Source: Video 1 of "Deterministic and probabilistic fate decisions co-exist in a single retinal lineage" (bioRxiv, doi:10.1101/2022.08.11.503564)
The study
The authors follow single neurogenic progenitors that express the transcription factor Atoh7 (Ath5) in the retina of living zebrafish embryos, and ask what their daughter cells become, in controls and after morpholino knockdown of fate genes.

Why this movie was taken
It shows example divisions in control embryos. The membrane reporter ath5:GFP-CAAX (grey), injected as DNA at the one-cell stage, mosaically labels Atoh7+ progenitors and their progeny. The file has three parts played one after another, each a different division; the first opens with a title card. Coloured dots were added by the authors to mark followed cells, with colour coding the cell type they assigned; arrows mark cell processes. Light-sheet imaging at 28.5 °C: stacks with 1 µm sections every 5 min for 15-24 h, begun at 28 or 36 h post fertilization (which applies here is not stated). Clock in minutes; scale bar 10 µm.

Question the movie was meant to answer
When an Atoh7+ progenitor divides, how do its daughters move and change shape, where do they settle, and do they resemble each other?

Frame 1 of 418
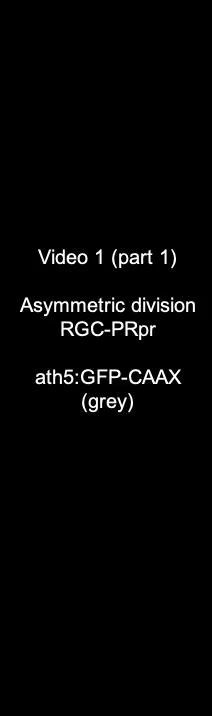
The system is the embryonic zebrafish retina, a pseudostratified neuroepithelium whose elongated progenitors span from the apical surface, beside the pigment epithelium, to the basal surface, facing the lens. In other work, nuclei move apically before mitosis, progenitors round up and divide there, and the daughters then travel to the layer suited to their fate: retinal ganglion cells (RGCs) basally, photoreceptors apically, and amacrine, horizontal and bipolar cells between. Atoh7, a bHLH transcription factor, marks progenitors entering neurogenesis, typically near their last divisions, and is required for RGC formation. Here its promoter drives GFP-CAAX, whose lipid-modified tail anchors it in the plasma membrane, so cell outlines and fine processes should be traceable. The GFP persists in progeny, so it reports lineage history rather than current Atoh7 expression.

The experiment asks whether sister cells, born together in one environment, take the same or different paths. No cell is visible yet: the title card only gives the authors' assignment, an asymmetric division yielding an RGC and a "PRpr", probably a photoreceptor precursor. If that holds, one sister should settle basally and grow an axon, while the other ends up apically; position and shape must supply the evidence, since no fate-specific marker is listed.

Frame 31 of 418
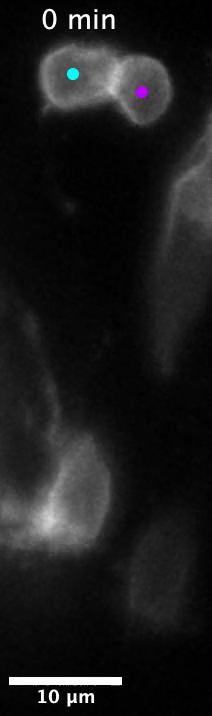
The followed Atoh7+ progenitor has just divided, and its two daughters are still rounded and pressed together. They lie at what is probably the apical surface, where retinal progenitors normally divide. GFP-CAAX outlines both cells and is brightest at their contact, as expected where two labelled membranes abut. Cytokinesis therefore looks complete or nearly so, although a narrow midbody bridge would not be resolved. The sisters sit side by side along the surface, so the cleavage plane was roughly perpendicular to it and both begin at a similar depth.

One daughter has a short, thin spike on its basal side, with a faint spot farther along. This may be an inherited basal process; in other work such a process helps RGCs move their cell bodies basally. That daughter also looks slightly larger, but this view cannot establish unequal volume. Other labelled cells lie deeper, including one near the basal side with bright membrane at its base, perhaps an earlier-born RGC.

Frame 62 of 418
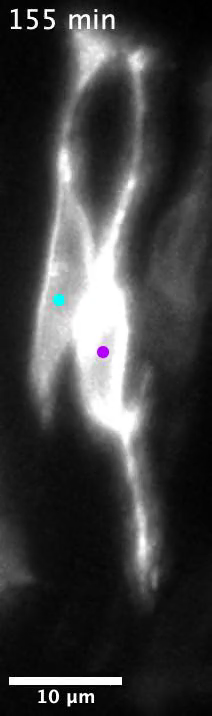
Both daughters leave the apical surface by bipolar somal translocation: each cell body moves basally while a thin apical process keeps it anchored. The purple-dotted sister leads from the first 25 min. Both bodies are about 20 µm deeper by 155 min, with most of that distance covered by 105 min. In other work, RGCs and photoreceptor precursors both make this initial descent, so leaving apically does not reveal fate. The dark gap between their apical processes probably holds unlabelled neighbours.

The sisters now diverge basally. Both have thin basal processes by 25 min, the earliest on the sister that now lags, so an early process did not mark the deeper cell. The leader's process is long at 45 min but reduced to short tufts by 135 min; it then shoots out about 13 µm in 10 min and becomes long and thick by 155 min. Fast regrowth toward the basal surface is likely, though part of the earlier process may have lain out of focus. The lagging sister's process meanwhile shrinks to a short taper. GFP-CAAX also rises more in the leader, perhaps through stronger reporter expression, though focal plane may contribute. The leader is the likelier RGC, but neither cell has visibly settled and no axon is identifiable.

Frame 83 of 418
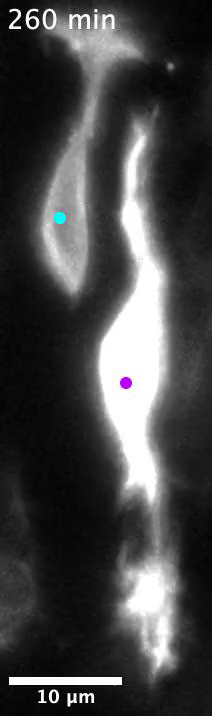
The sisters now move in opposite directions. The cyan-dotted daughter reverses: its cell body returns apically by about 10 µm, more than half of that by 170 min and the rest by 210 min, then drifts slightly basally. Its apical process stays attached throughout, while a thin basal process visible at 210-240 min is no longer seen at 260 min. In other work, photoreceptor precursors have been seen more basally before reaching the apical surface to divide [PMC5767219], so its behaviour now supports the "PRpr" assignment. Actomyosin probably contributes to the return.

The purple-dotted sister stays deep and gains only about 3 µm. Its basal process extends and spreads into a filopodia-bearing tip by about 165-170 min, probably near the basal surface. Its apical process reaches the surface until 255 min, thinning to a filament at its end from about 250 min. By 260 min its tip lies about 5 µm below the surface, leaving a small spot of membrane behind, which suggests abrupt detachment, perhaps by pinching off. In other work RGCs lose their apical contact in this way before or as axons form [PMC1636330]. Ragged protrusions appear basally, perhaps preceding axon formation, but no axon is identifiable. Its GFP-CAAX signal is now saturated, so its internal outline is lost.

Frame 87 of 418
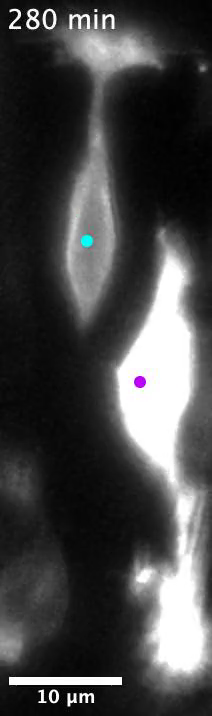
The purple-dotted sister is retracting its apical process, which strengthens the case for detachment. The process tip pulls back about 5 µm between 260 and 265 min and 3 µm by 270 min, then slows, ending roughly 10 µm deeper. The cell body hardly moves, so the process is shortening into it rather than being dragged down by soma translocation. Release of an apical anchor followed by actomyosin-driven retraction could explain the fast start, though neither is visible. Fine filaments at the tip at 275 min may be retraction fibres or filopodia.

Basally, the same cell's ragged ending consolidates into a broad foot at nearly constant depth, while side protrusions change from frame to frame. This looks like exploratory growth preceding an axon, but no lasting axon has formed.

The cyan-dotted sister keeps its spread apical attachment. Its body slips about 2-3 µm basally after 270 min, its apical process thins and its basal end tapers: a small adjustment, not a second descent so far.

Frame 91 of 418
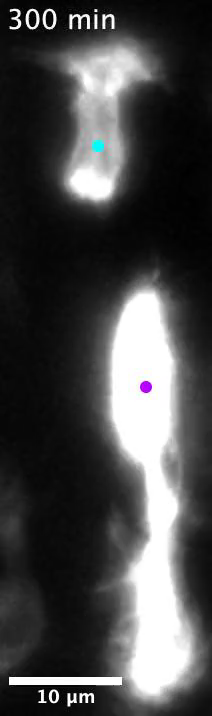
The cyan-dotted sister makes a second apical movement, so its slight basal slip was not a renewed descent. Its cell body rises about 8 µm, more than half of that between 295 and 300 min. Its basal taper withdraws by 285 min, then the whole basal end jumps up while the apical process shortens and widens, leaving a stubby column hung from the spread apical attachment. GFP-CAAX concentrates at its basal end, probably where membrane crumples during contraction. In other work, actomyosin drives the apical return of photoreceptor precursors, which fits but is not shown here.

The purple-dotted sister stays deep and becomes ovoid. Its apical process re-extends about 3 µm at 285 min, then retracts to little more than short wisps, so the retraction was not a simple one-way recoil. Basally, side protrusions form and vanish within minutes, including a faint lateral filament seen only at 295 min, while the stalk thickens by 300 min. Axon formation remains unproven.

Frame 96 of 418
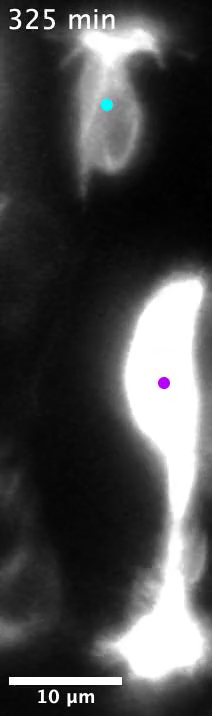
The cyan-dotted sister completes its apical return and begins reshaping there. By 305 min its body is gathered against the apical attachment, its basal end some 5 µm higher than at 300 min. It then eases about 2 µm basally while rounding out beneath the attachment, and a dim oval that GFP-CAAX outlines, probably the nucleus, becomes visible. The fast rise and slower relaxation suggest a contractile pull followed by release. Short-lived lateral filaments near the surface and a changing basal tail show it still probes its surroundings. Its position fits a photoreceptor precursor, although mature shape is absent.

The purple-dotted sister holds its depth. Its apical process re-extends briefly at 305 min, then shrinks to a blunt, bent end, so it has not regained the surface. Looped membrane along its stalk disappears by 310 min, the stalk slims, and the basal foot spreads sideways, sending fine filaments to one side at 320 min. This growth-cone-like spreading favours an RGC, but no axon has persisted.

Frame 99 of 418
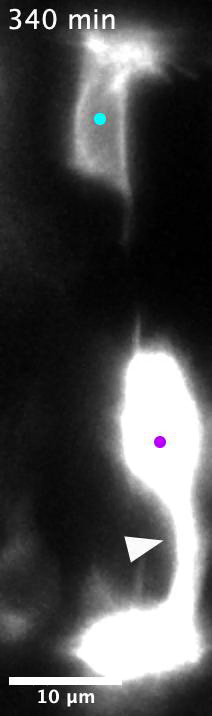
The purple-dotted sister resumes its basal migration, now without its long apical process. Its apical end draws in first, by about 3 µm at 330 min and more slowly after. Most of the cell body's roughly 5 µm descent follows by 340 min. Its basal foot holds its depth, so the body is closing on an apparently anchored end. Pulling through that attachment, rear contraction, or both could drive this; neither force is visible. A fine apical filament of about 3 µm appears at 340 min, probably a filopodium or remnant rather than a new anchor.

The foot also extends 3-4 µm to one side while thin protrusions come and go. The authors' arrowhead marks the stalk above it, which their caption names as the RGC axon. In other work, RGCs often form the axonal growth cone at the tip of the basal process, after filopodial activity biased toward the optic nerve exit [PMC1636330], so the stalk and one-sided foot plausibly are the young axon and its growth cone. A shaft running along the basal surface, the firmer evidence, is not yet seen.

The cyan-dotted sister stays apically attached and settles about 1 µm basally. Its side folds come and go and its fine basal tail shifts sides, so it is still remodelling.

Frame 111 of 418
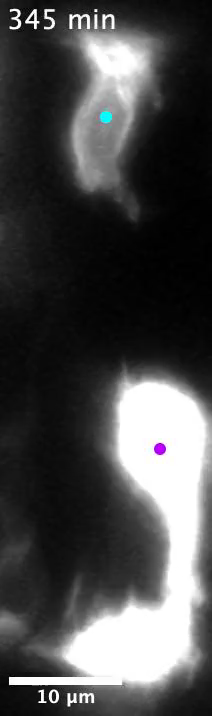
The purple-dotted sister continues its basal descent by drawing in its rear. In five minutes its apical end moves about 2.5 µm deeper and rounds into a dome, while the cell body widens by roughly 1 µm and the stalk thickens. Cell contents are probably being pushed or pulled toward the basal foot, which stays at the same depth. The fine apical filament shortens and moves down with the body, so it is not holding the cell at the surface and is more likely a remnant or filopodium.

The foot advances about 1 µm further to the same side, with a thin filament ahead of it and spikes along its apical face. This sustained direction strengthens the case for axon initiation, but no separate shaft is visible.

The cyan-dotted sister keeps its depth and apical attachment. It narrows to a neck beneath the attachment, and its fine basal tail is replaced by a shorter, ragged one, so remodelling continues without net migration.

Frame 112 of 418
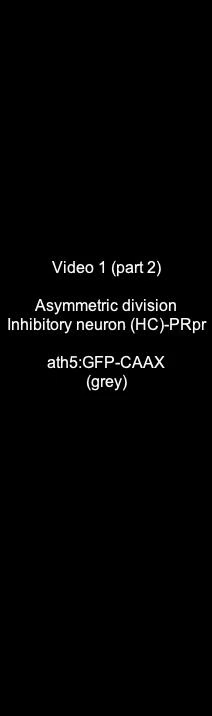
The first pair's record ends here with its sisters on opposite paths: one apically attached, the other deep and detached with a directional basal foot. That supports the authors' photoreceptor precursor and RGC assignments. The stalk and foot they call an axon fit a young growth cone, although no shaft was seen extending along the basal surface.

The file now turns to a different division, so no cell change can be read across this cut. The title card assigns it an inhibitory neuron, specifically a horizontal cell (HC), and again a "PRpr". If correct, Atoh7+ progenitors can pair a photoreceptor precursor with different sister types.

In other work, horizontal cell precursors first descend as bipolar cells anchored apically, detach about 2-4 h after birth, move deeper as multipolar cells, then turn back apically to their final layer [PMC9208757]. Both sisters could therefore move basally and back, so direction alone will not separate them. Better evidence would be apical detachment, multipolar protrusions and final depth, with no growth cone at the basal surface.

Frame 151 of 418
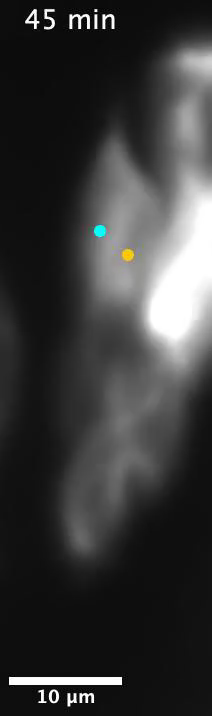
The second progenitor completes its division and its daughters begin their basal descent. At 0 min it is still one rounded oval at the apical surface; by 5 min two rounded daughters sit side by side, so cleavage was again roughly perpendicular to the surface, and by 10-15 min GFP-CAAX is brightest where their membranes meet. Between 15 and 45 min the cyan-dotted sister's marker sinks about 8 µm and the orange-dotted sister's about 11 µm, roughly 16-22 µm/h. They go from rounded to a shared spindle shape, as expected for cell bodies translocating beneath thin apical processes. One such process is visible above the pair at 25-35 min, supporting continued anchorage, though its owner is unclear.

The dot colour matches the first pair's "PRpr", making the orange-dotted cell the presumed horizontal cell. The sisters' order is not yet informative: the cyan-dotted cell is 3-5 µm deeper at 25-35 min, and the orange-dotted cell draws level and passes it by about 2 µm only at 45 min, when the border between them is blurred. A neighbour's signal saturates beside them, through stronger expression or movement into focus, and may hide processes on that side. The deeper labelled cells hold roughly the same depth.

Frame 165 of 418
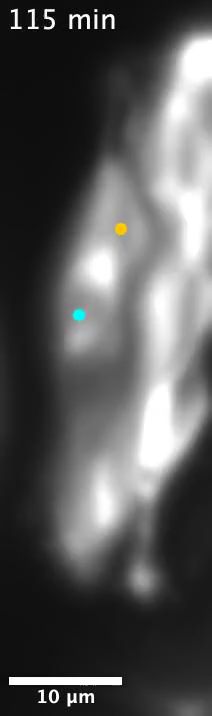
The sisters separate in depth, with the cyan-dotted cell moving below its orange-dotted sibling again. Both still descend until 55 min, but by 70 min the orange-dotted, presumed horizontal cell has risen about 3 µm while its cyan-dotted sister keeps sinking. The cyan-dotted cell ends about 7-8 µm deeper than at 45 min, having covered nearly half of that by 55 min. The orange-dotted cell dips, rises again and ends about 2 µm shallower. Its slight lead at 45-55 min was therefore brief, and the deeper cell is the presumed photoreceptor precursor, which fits an initial basal trip but is not diagnostic.

A thin apical process stays visible above the pair at 50-65 min and again at 80 min, supporting continued anchorage, though its owner is unclear. GFP-CAAX concentrates between the sisters from 80 min and becomes a compact spot, probably overlapping or folded membrane; internal membrane is possible.

The bright neighbouring labelled cell or cells extend basally by roughly 10 µm, with a fine, bulb-tipped basal process by 115 min, perhaps exploratory.

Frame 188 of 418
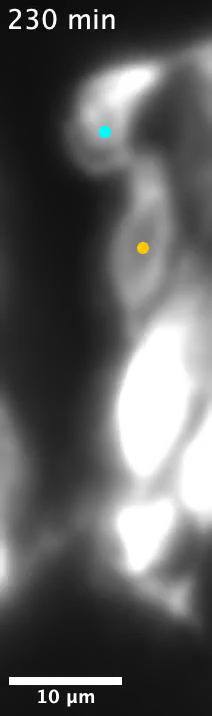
The cyan-dotted sister reverses and returns to the apical surface, overtaking its orange-dotted sibling. It rises about 9-10 µm by 135 min, when the two lie side by side, then another 6 and 3 µm by 155 and 175 min. The fast start and slowing arrival, with a taper trailing from its basal end, suggest contractile pulling, though actomyosin is unlabelled. By 190 min the tail is largely gone; the body then rounds up and eases 2-3 µm basally, while GFP-CAAX stays strong apically. This repeats the first pair's sequence and supports a photoreceptor precursor.

The orange-dotted sister rises slightly, sinks to about 8 µm below its 115 min depth by 210 min, then climbs most of the way back by 230 min. Its spindle shape and apical extension beneath its sister suggest bipolar migration; apical detachment and horizontal cell identity remain unproven.

The bright spot between them opens into a line at 135 min, favouring apposed membranes. A fine sideways process deeper down, from about 175 min, is probably a neighbour's.

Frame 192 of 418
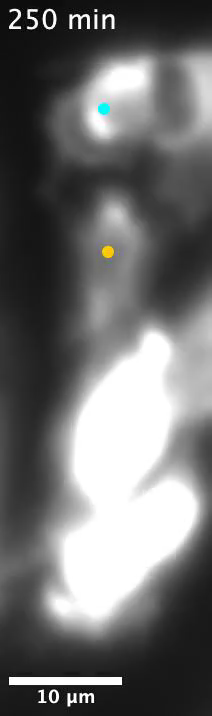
The cyan-dotted sister gathers closer to its apical attachment: its body rises about 2 µm by 245 min, reversing its earlier basal easing, while GFP-CAAX stays concentrated apically. It remodels in place, as the first pair's presumed photoreceptor precursor did.

The orange-dotted sister is still shifting depth without net travel. It rises about 2 µm by 240 min, then falls back by 250 min, when its apical end also lies about 4 µm deeper and a gap opens beneath its sister. That could be the start of apical process withdrawal, expected of a horizontal cell, but the cell also dims and blurs and neighbours shift, so a focal change could explain it.

The bright neighbour below probably retracts its apical process: a thin extension at 240 min becomes bulb-tipped and lower at 245 min, then a stub by 250 min. Near the basal surface, another process spreads sideways between 235 and 245 min, perhaps exploratory growth by an RGC. The merged bodies at 250 min probably overlap rather than fuse.

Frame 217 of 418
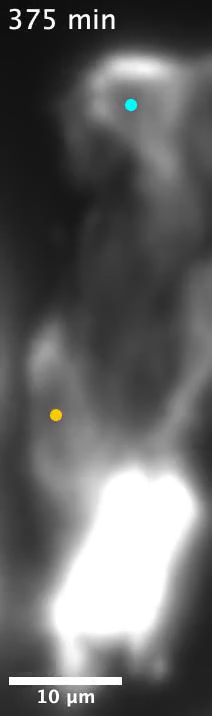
The orange-dotted, presumed horizontal cell makes its first large net descent since the pair separated, ending about 14 µm deeper while its sister stays apical, and appears to lose its apical process on the way. It drops about 5 µm by 270 min and regains some height until 315 min, still reaching its sister's base at 270-310 min with a thin, then stout, apical extension, so the gap at 250 min was probably focal. Between 310 and 320 min the end of that extension pulls back about 8-9 µm, mostly by shortening rather than by cell-body movement, leaving a blunt, ragged apex. The body then sinks about 7 µm from 315 to 335 min, with a side protrusion, and more slowly after. Apical detachment is therefore likely, and in other work it precedes the deeper, multipolar phase of horizontal cell migration [PMC9208757]. It is not proven, because a short apical taper returns at 350-365 min before the apex rounds off by 375 min. The deep excursion fits a horizontal cell's path but could also suit an amacrine cell.

The bright neighbours also sink and extend leg-like basal processes, so tissue thickening may contribute to the descent.

The cyan-dotted sister broadens beneath its GFP-CAAX-rich apical end, remodelling without net travel, consistent with a photoreceptor precursor.

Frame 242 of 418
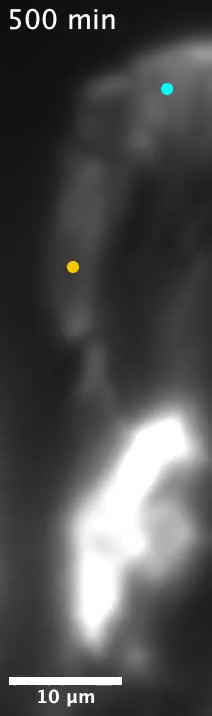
The orange-dotted, presumed horizontal cell reverses its deep excursion and migrates back apically. Its body climbs about 15 µm by 460 min, at roughly 12 µm/h from 380 min, before slipping back 2-3 µm and levelling off below its sister. The bright neighbours stay deep, so active migration is more likely than tissue movement. This down-then-up path matches a horizontal cell and makes my amacrine alternative less likely, though final depth is still unsettled.

The cell travels as a spindle with a pointed apical end rather than in the multipolar form described for returning horizontal cells [PMC9208757]. A thin strand lies above it from 390 min, at first separate from its apex, and by 415-420 min links that apex to the region beneath its sister. It could be a regrown leading process, a persisting apical process that had been out of focus, or a neighbour, so it does not settle whether the cell had detached. By 500 min the cell is a slim column, with a beaded basal process trailing beneath it; multipolar arbors are absent.

The cyan-dotted sister remains apical, losing its strong apical GFP-CAAX enrichment, perhaps through membrane redistribution or focus. The bright neighbours withdraw most of their basal legs and slim, revealing a dimmer rounded cell beside them.

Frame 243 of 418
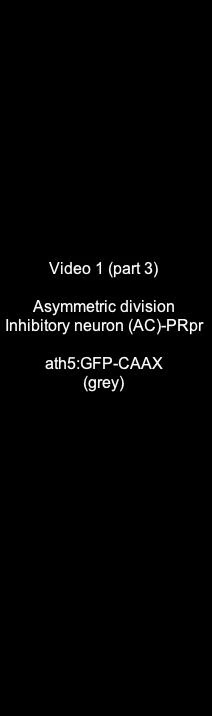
The second pair's record ends with both sisters on the apical side of their bright neighbours: the presumed photoreceptor precursor at the surface, its orange-dotted sister roughly 15 µm below after a deep excursion and return. That path supports the horizontal cell assignment, but the cell is still a slim column without multipolar arbors, so identity rests mainly on its trajectory.

The file now cuts to a third division, so no cell change can be read across it. The title card pairs another "PRpr" with an inhibitory neuron, now "AC", an amacrine cell. If correct, a photoreceptor precursor is the constant partner across all three examples, while its sister varies.

In other work, amacrine cells first descend by bipolar somal translocation, lose their apical attachment, then move multipolarly to settle in the inner part of the inner nuclear layer, above the RGCs. Useful evidence would be a detached sister that stays deep, without an axon or the horizontal cell's sustained apical return.

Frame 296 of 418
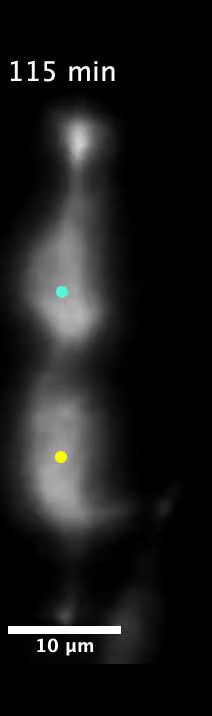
Both daughters of the third progenitor migrate basally, but the yellow-dotted sister, presumably the amacrine cell, keeps going after its sibling stops. At 0 min the dividing cell is two-lobed along the apical surface, so cleavage again sets the sisters side by side. From 10 min a tapering basal process extends beneath the yellow-dotted cell, so the sisters differ basally almost from the start. At 25 min they still share a bright GFP-CAAX contact. By 70 min the yellow-dotted body is about 14 µm deeper and the cyan-dotted one about 9 µm. The cyan-dotted cell then holds its depth, while its sister sinks another 7-8 µm by about 90-95 min at an undiminished 20 µm/h or so, then also stalls, leaving a separation of about 15 µm.

The cyan-dotted sister stays anchored by a thin apical process ending in a GFP-CAAX-rich foot, but has not yet made a photoreceptor precursor's apical return. The yellow-dotted sister becomes blunt apically and by 115 min extends a sideways protrusion from its base, above a fine, spot-tipped basal process. Apical detachment and a switch to multipolar movement would fit an amacrine cell, but its apical process could be hidden along its sister, and the protrusion may be transient.

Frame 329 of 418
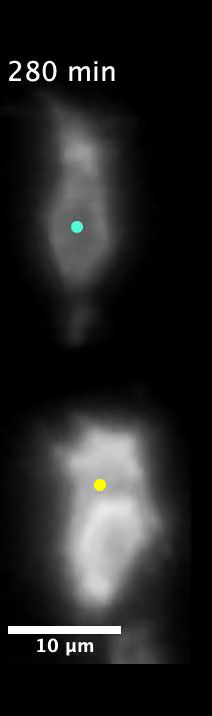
The cyan-dotted sister now makes the apical return it lacked at 115 min. Its body rises about 8 µm between 120 and 150 min, roughly 16-17 µm/h, while its apical process shortens and thickens beneath a fixed attachment. It then hovers near the surface: it rounds up by about 220 min, slips 2-4 µm basally and recovers more than once, and ends with a neck and basal tail. The quick rise recalls the other presumed photoreceptor precursors, but what follows is fluctuation rather than one slow relaxation.

The yellow-dotted, presumed amacrine sister moves irregularly. It jumps about 5 µm apically at 115-120 min, sinks part of the way back by 200 min, climbs about 7 µm by 215-225 min and then sinks about 9 µm by 280 min. Its sideways protrusion was transient: by 125 min the cell is a spindle with a long, bulb-tipped basal process and an apical neck against its sister, so its earlier bluntness did not show lasting detachment. It sprouts several basal protrusions by 200 min and shows an apical extension again at 225 min. By 280 min its apical end is ragged and a clear gap separates the sisters, favouring detachment and multipolar movement. The bright-rimmed oval at its base could be its nucleus or an overlapping neighbour.

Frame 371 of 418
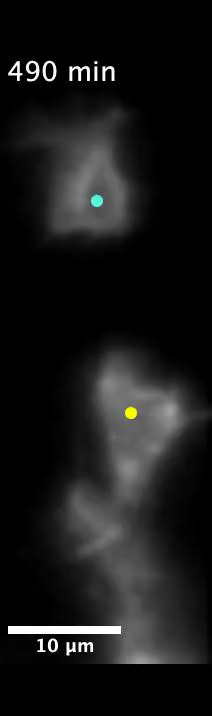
The yellow-dotted, presumed amacrine sister stops merely wandering and begins to polarise, now without visible apical anchorage. Its body sinks about 5 µm by 350 min, then climbs roughly 11 µm by 490 min, most of it between 435 and 475 min. As that climb begins, GFP-CAAX gathers at its base into a flat, laterally spread plate about 10 µm wide, clearest at 445-450 min. The plate stays at nearly the same depth while the body lifts away from it, then loosens into ragged branches by 465-490 min. This looks like the first attempt at an arbor. In other work, amacrine cells stabilise processes that touch the forming inner plexiform layer, and their bodies can later move apically away from it [PMC4529032], so this climb need not mean a horizontal cell. A neighbour's process below may add to the plate.

A beaded, spot-tipped filament reaches about 9 µm apically at 420 min but ends short of its sister, and the body has risen into that space by 455 min, so it was probably a leading process rather than a surviving anchor. By 490 min the cell is angular with a side protrusion. A much brighter body distinct from the dotted cell at 385 min makes the basal oval at 280 min likelier an overlapping neighbour.

The cyan-dotted sister compacts against the apical surface: its body rises about 3 µm by 420 min, its basal tail withdraws, and it becomes squat beneath a spread attachment with lateral filaments, consistent with a photoreceptor precursor.

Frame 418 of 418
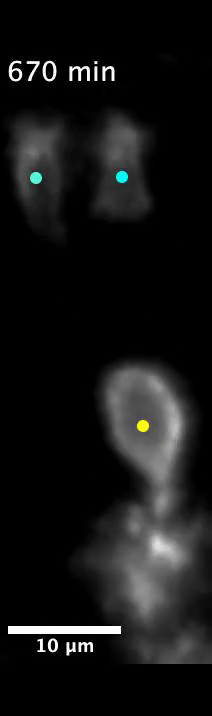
The cyan-dotted precursor divides at the apical surface, so it was still a cycling cell. It is rounding at 530 min, fully round by 545 min and elongating along the surface at 555 min; by 560 min a membrane separates two cells side by side, implying cleavage roughly perpendicular to the surface. Its compaction by 490 min may therefore have been partly pre-mitotic. In other work, committed cone precursors are columnar cells that divide once more at the apical surface [PMC5767219]. Here both daughters become largely separate columns by 630 min and stay apical through 670 min instead of repeating the parent's basal trip. Their similar behaviour contrasts with the preceding asymmetric division, although mature photoreceptor shape is absent.

The yellow-dotted sister consolidates its polarity. From about 525-545 min a single basal stalk reaches a compact GFP-CAAX-rich, laterally spread arbor, at about the depth of its earlier basal plate; the authors mark it at 565 min. The body stretches and rises 5-6 µm between 580 and 630 min, then rounds and drops 3-4 µm by 670 min. The arbor and the apical daughters shift up to about 3 µm in the same sense, so part of this is shared tissue movement, but the stalk does lengthen. That suits an amacrine cell entering the forming inner plexiform layer better than a horizontal cell, though neighbours' processes probably add to the arbor.

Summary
Atoh7+ progenitors divide apically, and their daughters descend as elongated cells, at least some on an apical process, before choosing different depths. In all three pairs, filmed from about the time of division, one sister (presumed photoreceptor precursor) returned to the apical surface: mainly at 155-210 and 295-305 min in pair 1, 115-175 min in pair 2 and 120-150 min in pair 3. Actomyosin probably helps, but was not labelled.

The other sister varied. The presumed RGC stayed deep, lost its apical contact at about 255-260 min and spread a basal foot sideways; the authors call its stalk the axon. The presumed horizontal cell probably lost its apical extension at 310-320 min, sank until about 375 min, then climbed about 15 µm by 460 min. The presumed amacrine cell wandered irregularly, spread a basal plate at 445-450 min, lifted its body away and by about 545 min had a basal stalk reaching a spread arbor. The third pair's apical sister was round at 545 min and had divided by 560 min. These routes place sisters from one division at different depths, as a layered retina needs.

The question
The movie answers this partly. Sisters begin alike and side by side (frames 31, 143, 273), then diverge in movement, shape and depth. One ends apical; its sibling becomes a deep cell with a basal foot (frames 91-111), a slim column about 15 µm below (frame 242), or a rounded body above an arbor (frame 418). The divergence is clear in all three pairs. Identity is less secure: no axon running along the basal surface, multipolar horizontal cell or mature photoreceptor was resolved, and names rest on the authors' dots plus trajectories. Three selected examples cannot show how often divisions are asymmetric. The precursor's own daughters did resemble each other through 670 min.

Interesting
1. The apical sister divided again, and neither daughter repeated the basal trip by 670 min. Its return may therefore position a committed precursor for a final symmetric division, as described for cone precursors [PMC5767219]. The division is near certain; shared fate is only likely. Test: longer tracking with a photoreceptor reporter such as crx.

2. Apical returns included fast pulls, followed in pairs 1 and 2 by a 2-3 µm basal easing and in pair 3 by back-and-forth shifts. In pair 1, GFP-CAAX gathered at the basal end (300 min), suggesting contraction from behind. The motion is fairly certain; the mechanism is a guess. Test: image myosin in these cells and inhibit it in single cells.

3. The presumed RGC lost apical contact at about 255-260 min and its process mostly retracted by 280 min, but its body made its roughly 5 µm descent only by 340 min. Losing the apical anchor may permit final descent without directly driving it. Confidence is moderate, from one cell. Test: cut the process early by laser and see whether descent advances.

4. The presumed amacrine cell's basal plate at 445-450 min lay within about 2 µm of its later arbor, while its body climbed away. An early contact with the forming inner plexiform layer may fix arbor depth before the body settles. Confidence is moderate, since neighbours overlap. Test: label this cell alone with a plexiform-layer marker and track plate and arbor together.

